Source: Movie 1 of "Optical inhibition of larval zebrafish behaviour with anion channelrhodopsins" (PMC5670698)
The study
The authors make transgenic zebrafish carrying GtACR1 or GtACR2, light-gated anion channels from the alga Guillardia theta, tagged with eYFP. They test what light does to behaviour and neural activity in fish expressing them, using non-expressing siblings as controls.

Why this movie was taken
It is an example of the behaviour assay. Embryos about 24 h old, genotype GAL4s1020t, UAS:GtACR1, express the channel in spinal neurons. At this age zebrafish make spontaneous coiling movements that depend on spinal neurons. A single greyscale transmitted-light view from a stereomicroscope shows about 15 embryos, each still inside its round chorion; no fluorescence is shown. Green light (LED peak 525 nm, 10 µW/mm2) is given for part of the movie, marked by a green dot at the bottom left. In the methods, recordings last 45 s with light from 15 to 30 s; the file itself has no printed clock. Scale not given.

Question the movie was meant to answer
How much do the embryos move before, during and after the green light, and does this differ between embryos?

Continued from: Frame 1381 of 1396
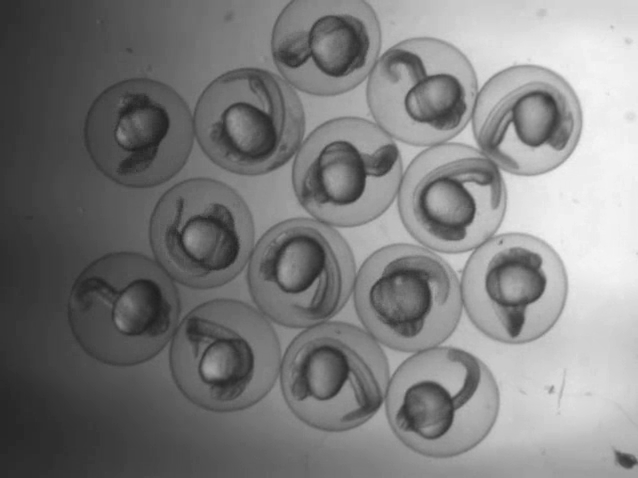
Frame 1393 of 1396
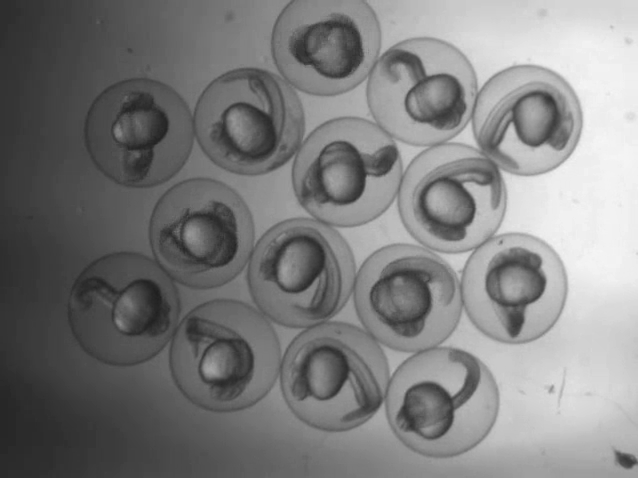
The spinal rhythm is still running as the recording ends, about 16.3 seconds after light-off on the protocol's timing. In the last 0.4 seconds, three embryos move and twelve hold still or nearly so. The mid-left embryo draws its tail progressively tighter until it folds against the yolk, so motor neurons are probably still driving the trunk muscle on the bending side. The uppermost embryo starts later but faster, pulling its tail in and rolling its body within about a tenth of a second. Having coiled about 1.5 seconds earlier, its circuit has evidently recovered enough to fire again.

The upper-left embryo turns slightly and its tail swings to a new position over the first 0.2 seconds, then slows, more like the end of its earlier coil than a new burst. These three do not touch one another and differ in timing, which fits independent pacemakers. The still embryos say little about suppression, because pauses this short were common before the light.

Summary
At about 24 h, each embryo's young spinal cord generates its own rhythm. In earlier work, electrically coupled pacemaker interneurons and motor neurons, driven by a persistent sodium current (PMC3525839), contract one side of the trunk. Here the bursts appear as brief tail coils followed by slower recoil. In the dark (0 to 15 s on the protocol's timing) every embryo coiled at least once, about 41 starts in all, at mostly staggered moments.

Green light arrived at about 15 s. Seven embryos began to move within about 0.6 seconds and a few shifted slightly; tails then settled. No coil started for the remaining fourteen seconds, probably because GtACR1 chloride conductance shunted spinal neurons or held them inactivated. About a third of a second after light-off at 30 s the first embryos moved, fourteen were moving by 0.8 seconds, and the last joined by one second. A looser second wave followed about two seconds after light-off, then separate rhythms to the end.

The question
The movie answers the question clearly for the group. Coiling is frequent before light (frames 1 to 451), shows a brief flurry at onset (frames 460 to 500), and is then absent until light-off (through frame 907). It returns almost together (frames 916 to 934). Starts are roughly doubled in the first five seconds after light (29, against 9 to 16 per five seconds in the dark), return to the dark level in the next five (17), and end at or below it.

Embryos differ in the dark: some coil four or five times, while the uppermost and right-of-centre ones coil once. All share the silence and all join the restart, though the far-right one only twitches. Expression is not visible here, but the same paper's movie of embryos without GtACR1 supplies the control: about 25, 13 and 19 starts before, during and after the same light, twelve of fifteen coiling in the light, and no volley at either switch. GtACR1 is therefore the likely cause of the complete silence.

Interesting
1. The spinal circuits restart nearly in unison, and part of the group fires a second near-synchronous burst. Release from the block could trigger rebound firing that sets pacemakers to a similar phase. I am confident of the first volley, which earlier work in this driver line also reports (PMC7170653), and moderately of the second. Repeated trials, with patch recordings from interneurons and motor neurons at light-off, would test it.

2. Several embryos, mostly not touching, move within 0.6 seconds of light onset. Immature neurons may hold high chloride, so opening GtACR1 could briefly excite them; earlier work found such movements, and onset spikes in motor neurons when chloride was set high (PMC7170653). Confidence is moderate, because a dark cluster reached six. Varied onset times, gramicidin perforated-patch recordings, and altered chloride transport (NKCC1 or KCC2) would help.

3. Light may also act on the embryo itself. Starts roughly halve in the light in embryos without GtACR1, and milder suppression of opsin-negative embryos has been reported (PMC7170653), so part of the silence could be native. One control movie is a small sample; opsin-mutant carriers of GtACR1 and a range of intensities would separate the two.

